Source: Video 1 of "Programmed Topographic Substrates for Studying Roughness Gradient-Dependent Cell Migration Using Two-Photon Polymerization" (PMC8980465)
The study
The authors make polypropylene films with programmed surface roughness (Rz), by two-photon polymerization of a master followed by nanoimprinting, and film single MG63 human osteosarcoma cells on them. Some films have uniform roughness, low or high; others have a graded roughness.

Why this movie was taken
It records a cell on the uniform low-roughness film (Rz about 0.2-0.5 µm), coated with SiO2 and fibronectin. Cells were seeded sparsely and left 2 h to attach. Imaging is phase contrast on an inverted microscope at 37 °C, with no fluorescent marker; the study's stated interval is 10 min. Contrast is low because the textured surface scatters light. Single panel with black side borders; no clock or scale bar is visible in the frames checked.

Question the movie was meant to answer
How do the shape, position and direction of movement of a cell on this surface change over time, if at all?

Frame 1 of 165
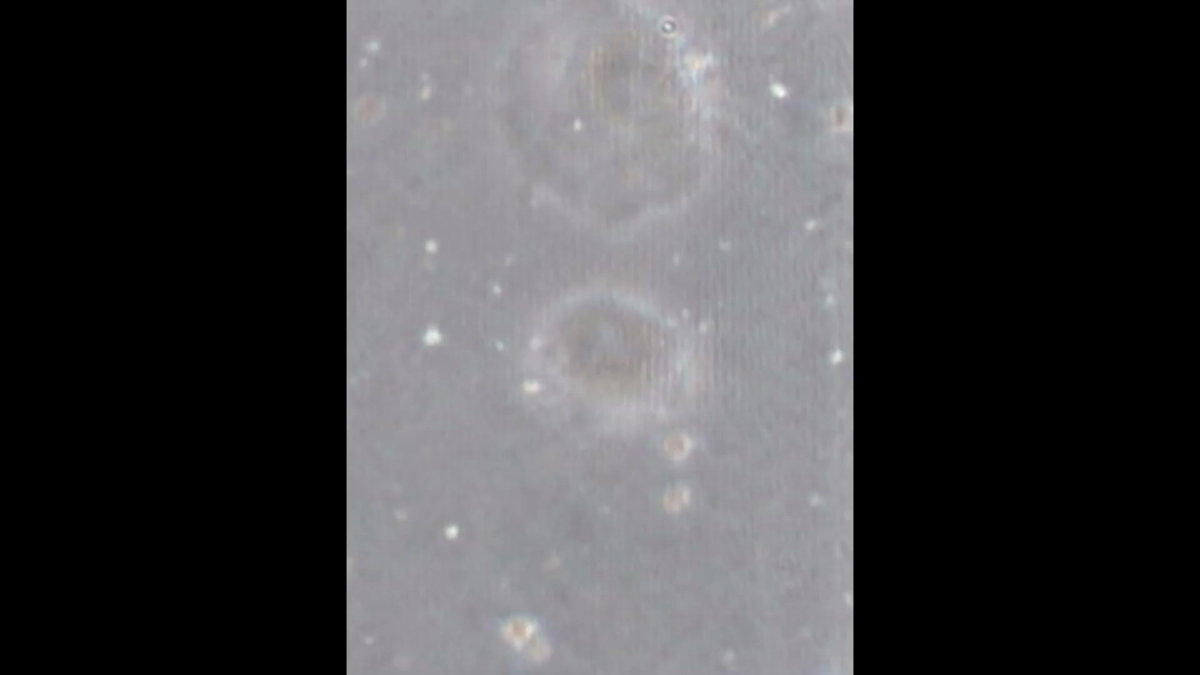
The system is a pair of MG63 osteosarcoma cells on a stiff polypropylene film, which they grip through its fibronectin coat. Integrins bind fibronectin and cluster into adhesions that link to actin. Actin polymerization pushes thin lamellipodia outward, while myosin II pulls on the adhesions and retracts edges that lose their hold. A cell migrates when one side becomes a persistent front and the other a contracting rear; with protrusion balanced around the rim, it spreads without travelling. Roughness can influence this by changing where adhesions form and mature. Because this film is probably the uniformly smooth one, it should offer no directional cue, so any polarity would have to come from the cell itself or its neighbour.

About two hours after seeding, the cells appear to be at different stages of spreading. One is compact and nearly round, its thick, dark body closely ringed by a phase halo, with no clear leading edge or tail. Its neighbour covers more area, with a thick region, probably around the nucleus, set off-centre in a flatter sheet whose margin bulges toward the compact cell. A cell-free gap still separates them. Low contrast could hide very thin lamellae, and one frame cannot show whether either cell is moving.

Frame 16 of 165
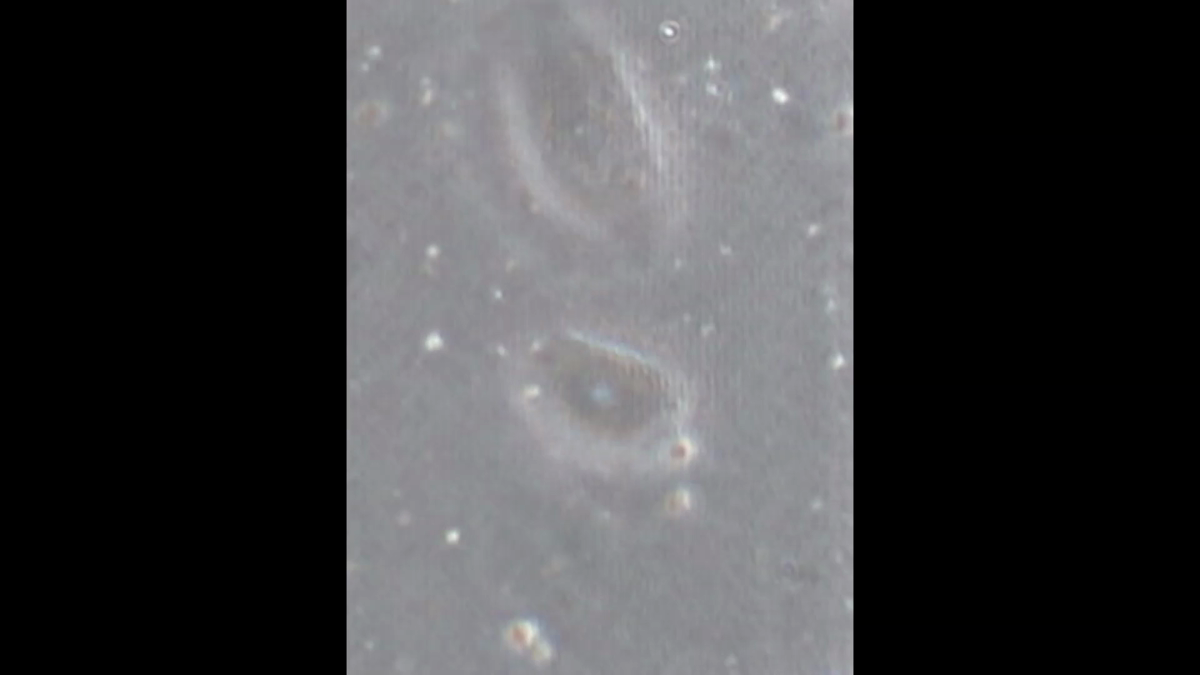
The compact cell has begun to polarize and shift its body away from its neighbour, by about a quarter of its starting diameter and much more than the slight common shift of the surrounding debris. Its round outline has become an angular lens, and the side facing the neighbour has moved inward by a similar distance to form a nearly straight, sharply bounded margin. An edge like this is typically held taut by contractile actomyosin between adhesions at its corners, so here it is probably the retracting rear. The pale zone on the far side has widened and may be a thin lamella, although phase halo could look similar.

The neighbour has drawn in its broad sides and become an elongated body with strong halos along both flanks, which suggests contraction and thickening along a new axis. The two cells changed together, but I see no contact between them, so contact-induced repulsion remains only a guess. The first fifteen frames repeat one exposure, so all of this is a single step between two images and the order of events within it is unknown.

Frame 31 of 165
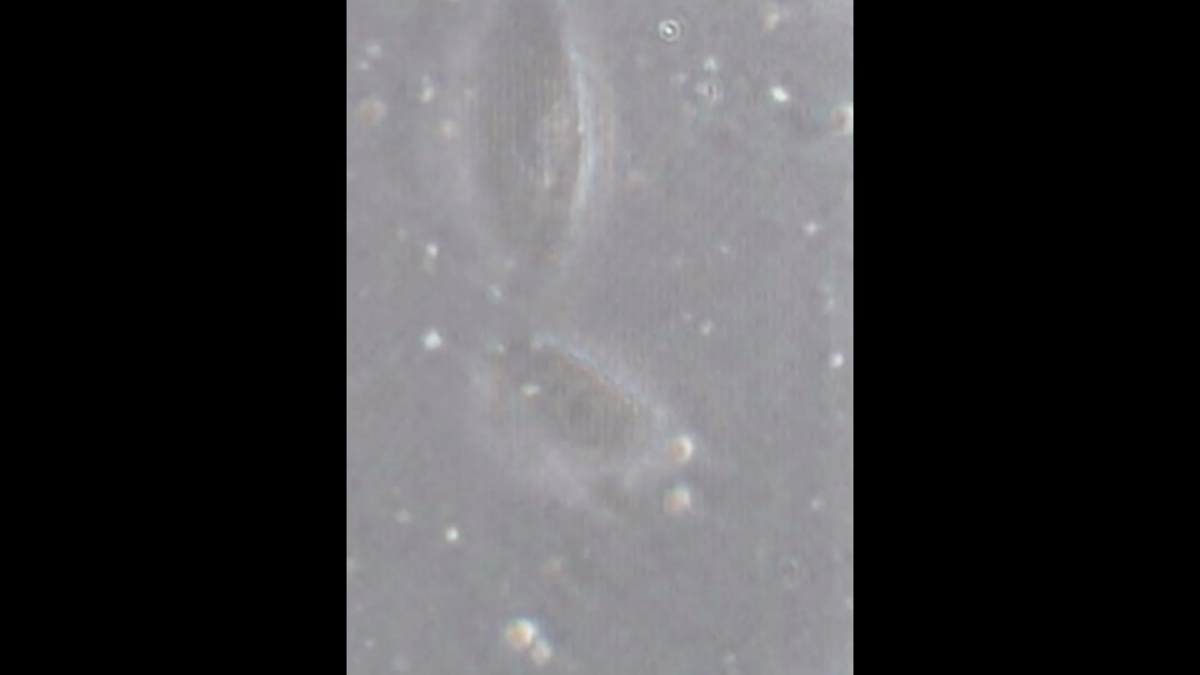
Both cells are now shifting sideways in the same general direction, while debris on the film stays put. The neighbour has swung its long axis and tapered toward the once-compact cell. Its trailing flank has moved inward and keeps a sharp, bright edge, while the opposite flank has lost its strong halo and probably flattened into a protruding sheet. That asymmetry fits actin-driven advance on one side and myosin-driven retraction on the other.

The once-compact cell has lengthened obliquely and become paler, losing its bright central spot. It is probably flattening as new adhesions share its tension, though a slight focus change could add to this. Its taut margin has kept retracting but has pivoted, swinging inward about twice as far at the end away from the neighbour, which fits uneven adhesion release along a contractile edge. The cell has also extended at the corner nearest the neighbour and in a small lobe on the far side.

The narrowing gap between the two tips weakens my repulsion guess; thin contact cannot be excluded. Again the change is one step between two exposures, so it could be steady or sudden.

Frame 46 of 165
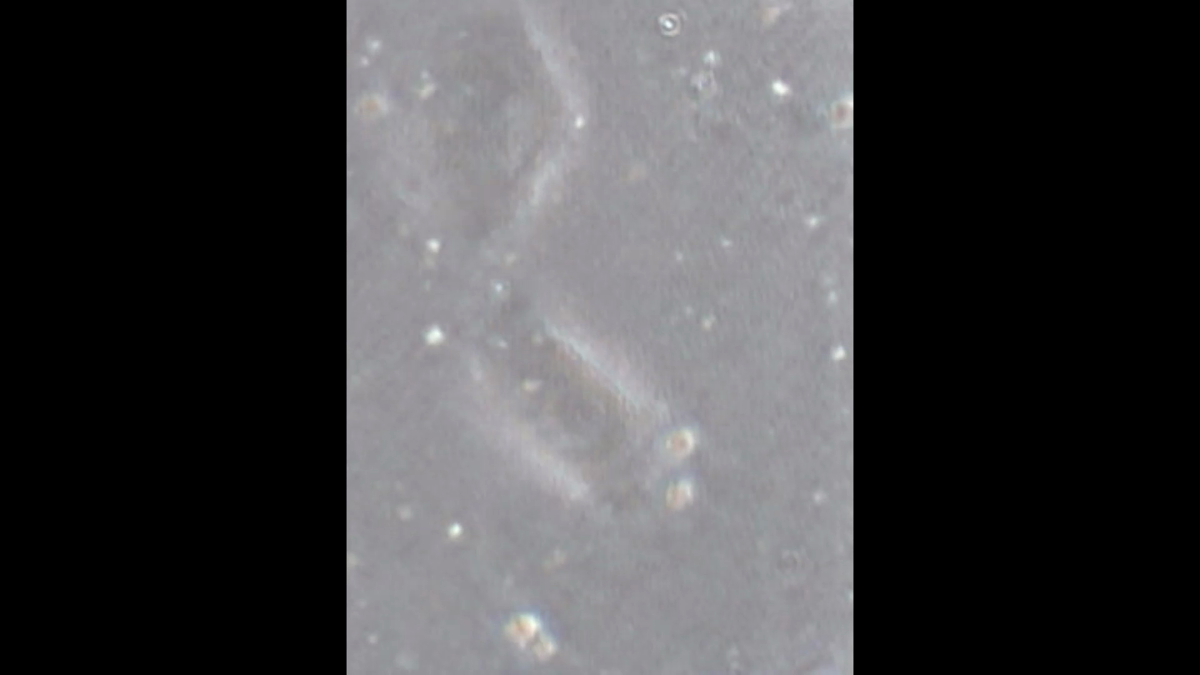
The neighbour is now advancing sideways against a rear that has not fully let go. Its body has become broader and paler and has spread toward the side I took as the front, fitting a flattening lamella there. Its formerly smooth trailing edge is bent into two nearly straight segments meeting at a bright point. That point has kept its place on the film since the first frame, when the cell's sheet lay over it, so it is a surface particle that the retreating edge has now met rather than part of the cell. The particle, or an adhesion beside it, probably holds the margin there while actomyosin pulls it inward on either side.

The other cell has almost stopped shifting and become a bipolar strip: both long flanks are now straight and haloed, with dark, thin extensions at the ends, one reaching toward the neighbour. Balanced pulling between end adhesions would produce this shape without travel. The margin that had been retracting is now nearly still along the half closer to the neighbour and has moved only a little farther in at its outer end, so rear retraction has stalled. Contact between the tips remains unresolved.

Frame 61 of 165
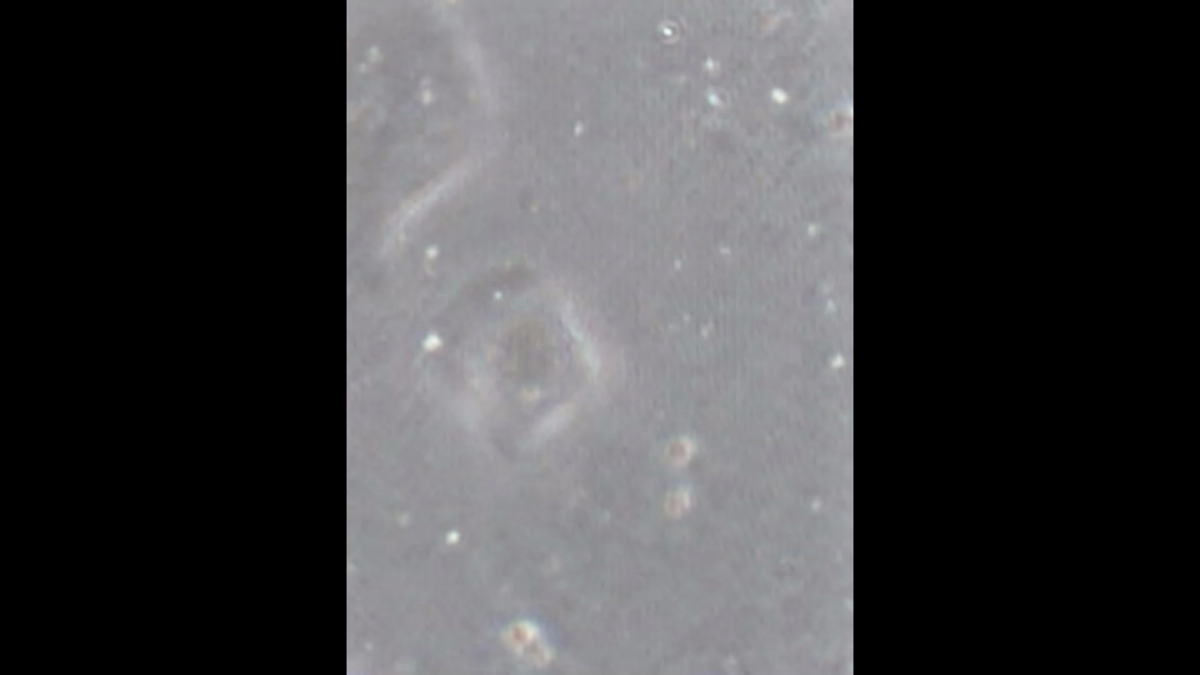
The neighbour's rear has let go and followed its front, completing the advance that had looked stalled. The margin has moved well off the surface particle, which remains in place on bare film. The retreating edge is still angled without it, so my suggestion that this particle held the rear and created the angle is weakened; cortical tension or other adhesions may maintain it.

The other cell has turned from a strip into a travelling cell. Its far end has withdrawn from the two debris particles, and its body has moved toward the space the neighbour was leaving. A broad dark crescent now caps the side facing the neighbour, probably a lamellipodium widening from the earlier extension, while bright converging edges mark the probable contracting rear. The balanced pull has evidently been broken. Clear film now separates most of the two margins, and following into vacated space argues further against repulsion.

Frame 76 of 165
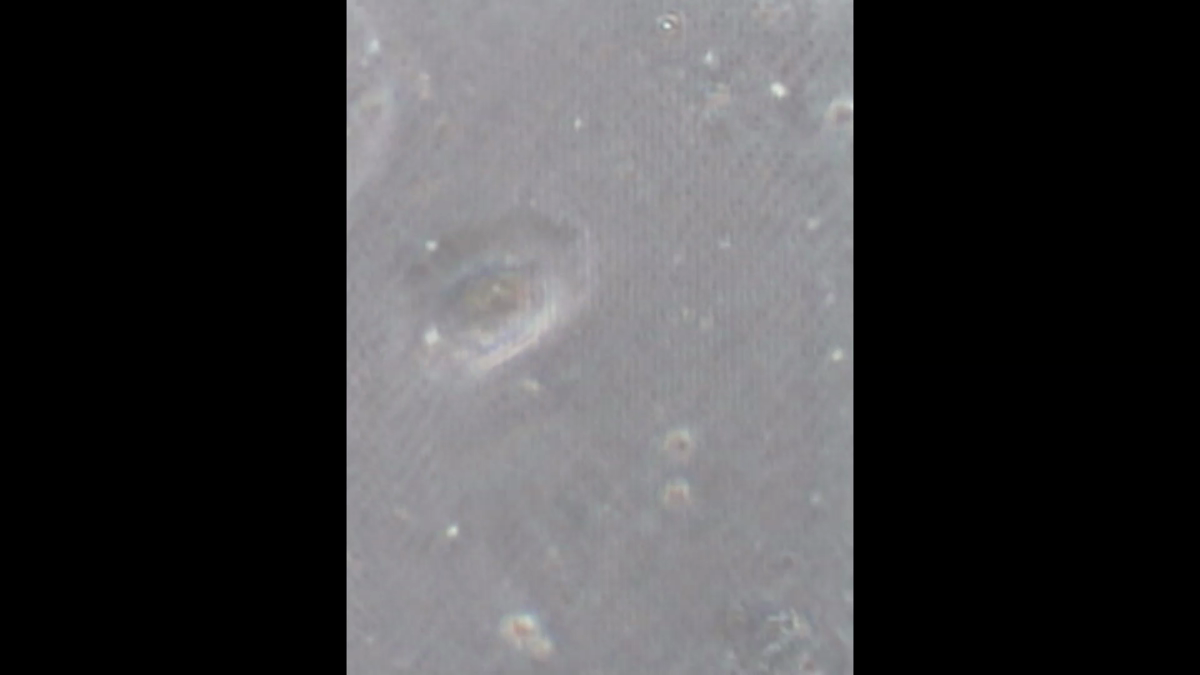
The following cell has settled into efficient crawling, with front, body and rear advancing together toward the space its neighbour left. The dark crescent at its front has broadened into a wide arc, probably a lamella extended by branched actin, and the thick body, probably containing the nucleus, has elongated across the direction of travel. Its two converging rear edges have become one nearly straight, bright margin, which fits actomyosin contracting across the back as old adhesions release.

Specks fixed to the film confirm real travel. One that lay beneath the body is now on bare film behind the rear, while another that lay under the lamella is now beneath the body. The cell crosses such specks without obvious pinning.

The neighbour has continued away and has nearly left the field, so the gap is wider. The follower now holds its polarity without visible contact, suggesting self-sustained front–rear organization, although soluble signals or traces left on the film could still guide it.

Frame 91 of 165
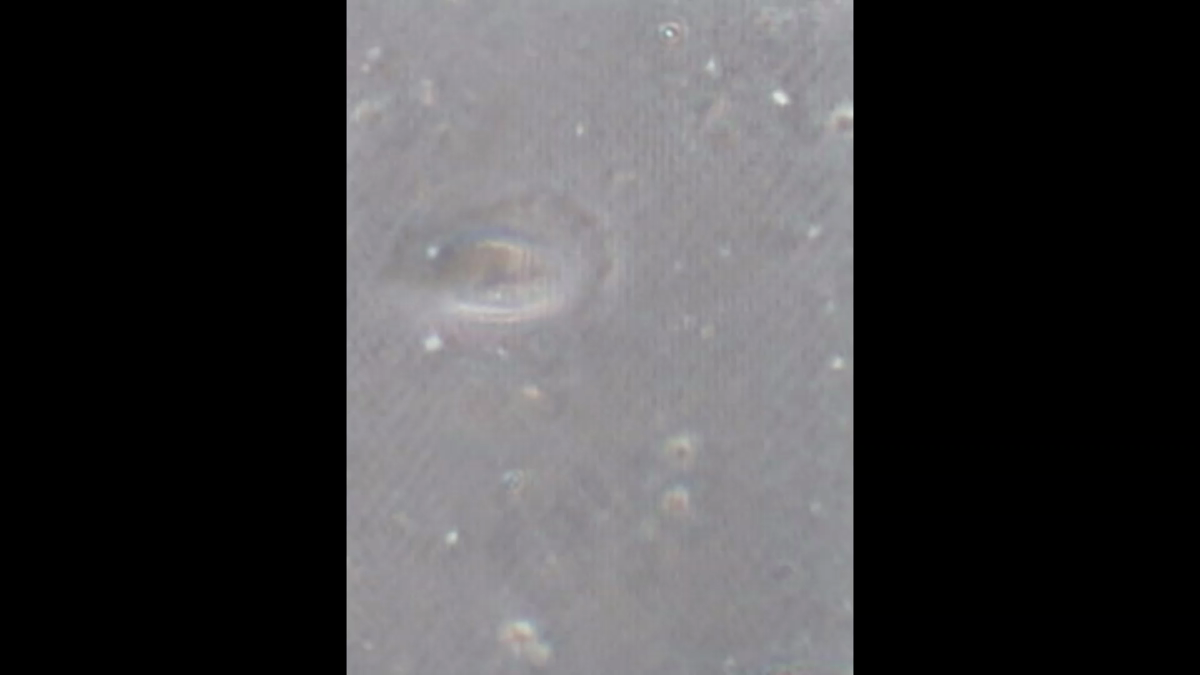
The remaining cell keeps crawling, but its front–rear axis has turned. The trailing corner beside a bright speck has let go, leaving that speck on bare film, and the rear has swung by about 30 degrees from an oblique line into a shallow, bright arc. Uneven adhesion release would do this: actomyosin pulls in the freed corner, which moved about twice as far as the opposite end.

The front has advanced over fixed debris and widened at both ends. One end tapers to a thin, dark point past another speck, while the opposite end carries a rounded rim, probably lamella. The thick body lies across the direction of travel and has shifted toward the tapered end. Its contrast is sharper, perhaps because contraction has heaped it up, though focus may contribute.

The neighbour has left the view, yet polarity persists, favouring an internally maintained front. The evidence on following is mixed: the rear no longer lies square to the neighbour's exit, but the thick body has still shifted to the exit side. On a film without a designed gradient, the turn probably reflects local adhesion turnover.

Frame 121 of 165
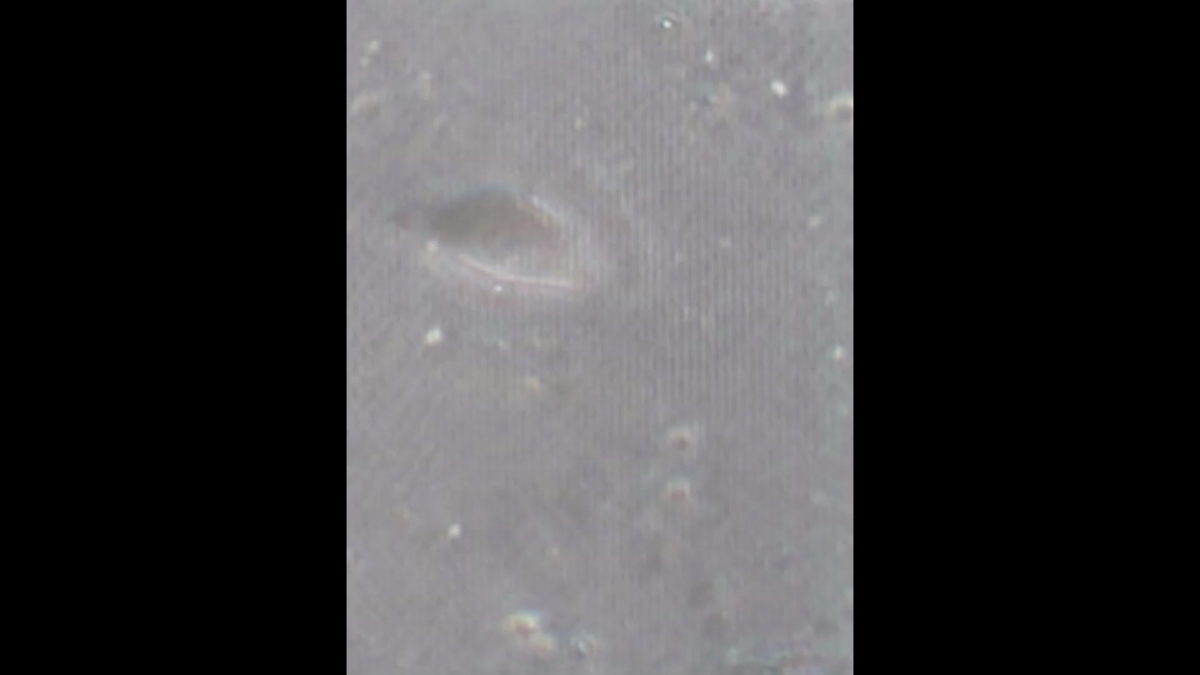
The cell's body and rear have caught up with its front, turning the broad crawler into a slimmer, tapered spindle. This took two steps. First the cell stayed broad: its lamella looked fainter but kept its outline, the thin, dark tip reached a little farther out, and the whole rear crept forward evenly. Then the thick body moved up to about where the lamella's rim had been, with little new ground gained ahead of it. The rear followed, baring one speck that had lain just inside it, while a second, once well within the cell, now sits at its trailing side. This fits myosin-driven contraction and rear release outrunning new actin protrusion.

In the second step the rear released unevenly: its margin is straighter and tilted because the end nearer the thin tip moved several times farther than the other, which barely moved. That tip has also shifted forward, so it is not a fixed anchor, and the opposite end now tapers to a point. A bright edge has appeared on the front flank beside that point, where lamella had been, suggesting a steeper, tensed margin after lamellar withdrawal. Lower contrast could hide a thin remnant. With two pointed ends and a reduced front, polarity may be about to reorganize.

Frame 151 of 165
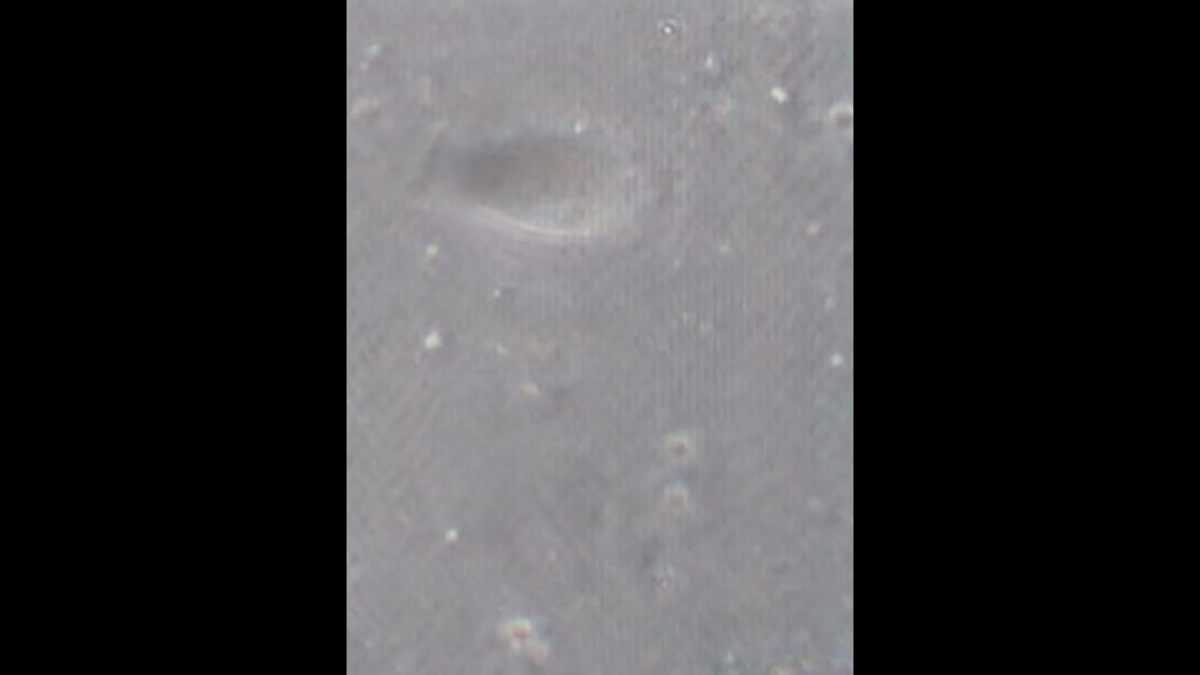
The cell has rebuilt its front and gone on advancing the same side, so the polarity reorganization I suggested did not happen, although its path has veered. First, the bright, tensed edge on the front flank disappeared and a dark, thin extension appeared at that end, probably renewed actin-driven protrusion. The thin tip at the other end reached outward too, so the cell became very broad across its path. The rear pulled forward mainly at the end with the new extension, making its margin more level. The whole cell then advanced, with its thick body shifting well over toward the newly extended end. Its rear left the speck at its trailing side on bare film, and its front reached the particle where the neighbour's rear had bent earlier. The cell therefore now stands on film the neighbour once covered.

In this second step all of the rear moved, but the end with the thin tip moved farther, so its margin tilts again. The tip has been drawn inward and is now a blunt, angular corner. The two ends of the rear therefore lead by turns, probably as adhesions yield to actomyosin tension on one side and then the other. Fish keratocytes can also show oscillatory retraction of the trailing edge (PMC3086868). The veer toward the newly extended end suggests that uneven protrusion and release can steer the cell while its front persists without a neighbour in view.

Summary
MG63 cells crawl by pushing out actin-rich lamellae, gripping fibronectin through integrins, and using myosin II to pull the body forward and release the rear. Only shape and position are visible here; the molecular roles come from other work. The movie is eleven separate exposures, each held for fifteen frames, so frame numbers give the order of events but nothing between exposures is seen.

At frame 1 one cell was compact and nearly round, beside a larger, flatter neighbour. By frame 16 the compact cell had shifted away; by frame 31 it had elongated obliquely, while the neighbour narrowed and moved sideways. By frame 46 the first cell was a stalled bipolar strip. By frame 61 its far end had released and a probable lamella faced the neighbour's vacated space. It then crawled persistently, and its axis turned between frames 76 and 91, after which the neighbour was out of view. Its lamella persisted at frame 106 but had withdrawn by frame 121, leaving a spindle; by frame 151 the front had rebuilt and the cell had advanced again, veering to one side. Polarity thus stalled and reoriented early (31–61), and was then maintained despite fluctuations of the front.

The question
All three properties change. Shape passes from round (frame 1) to oblique and bipolar (31, 46), to a broad crawler (61–106), a spindle (121) and a broad form again (136–151). Position shifts, relative to fixed debris, by about 1.3 times the cell's starting diameter from first to last exposure, although this is less than the long axis of the spread cell. Direction nearly reverses between the first step (1–16) and the restart (46–61). Afterwards the path curves, first toward the neighbour's exit (61–91) and later to the opposite side (91–151), a bend of very roughly 40 to 75 degrees depending on whether the outline or the thick body is followed. The movie answers this clearly in qualitative terms, but only partly in quantitative ones. If the stated 10 min interval applies to every exposure, it spans about 100 min, but no clock or scale confirms this, and thin edges are hard to see. One long-tracked cell, with a neighbour early on, cannot show whether low roughness causes this behaviour.

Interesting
First, the cell initially moved away from its neighbour, then advanced into the space that neighbour vacated, and by frame 151 stood on film the neighbour had covered. This could be chance, soluble signalling, or a response to traces left on the film. In other work, MDCK cells deposit fibronectin and laminin, and later cells on such conditioned tracks migrate more persistently (PMC8257581). Confidence is high in the reversal and overlap, low in any guidance. Compare isolated cells with pairs, and test cells on fibronectin previously crossed by others.

Second, the cell travels broadside, its long axis across its path, and the two ends of its rear often advance unequally. The tip end led in 76–91 and 106–121, the opposite end in 121–136, and the tip end by a smaller margin in 136–151; in 91–106 the rear moved almost evenly. Staggered adhesion release could produce this, as in keratocytes with oscillating rear retraction (PMC3086868). Confidence is moderate in the geometry, low in a true rhythm. Image paxillin and myosin light chain at shorter intervals, then partially inhibit ROCK.

Third, the cell crosses fixed specks without obvious stalling (61–151), yet the neighbour's rear bent sharply at one particle (46) before moving off it. Isolated obstacles may therefore be tolerated by the front but briefly hold a retracting edge. Confidence is low to moderate, because speck height and attachment are unknown and the neighbour's edge stayed angled after leaving the particle. Print isolated bumps of defined height on smooth film and measure speed, turning and adhesion placement.

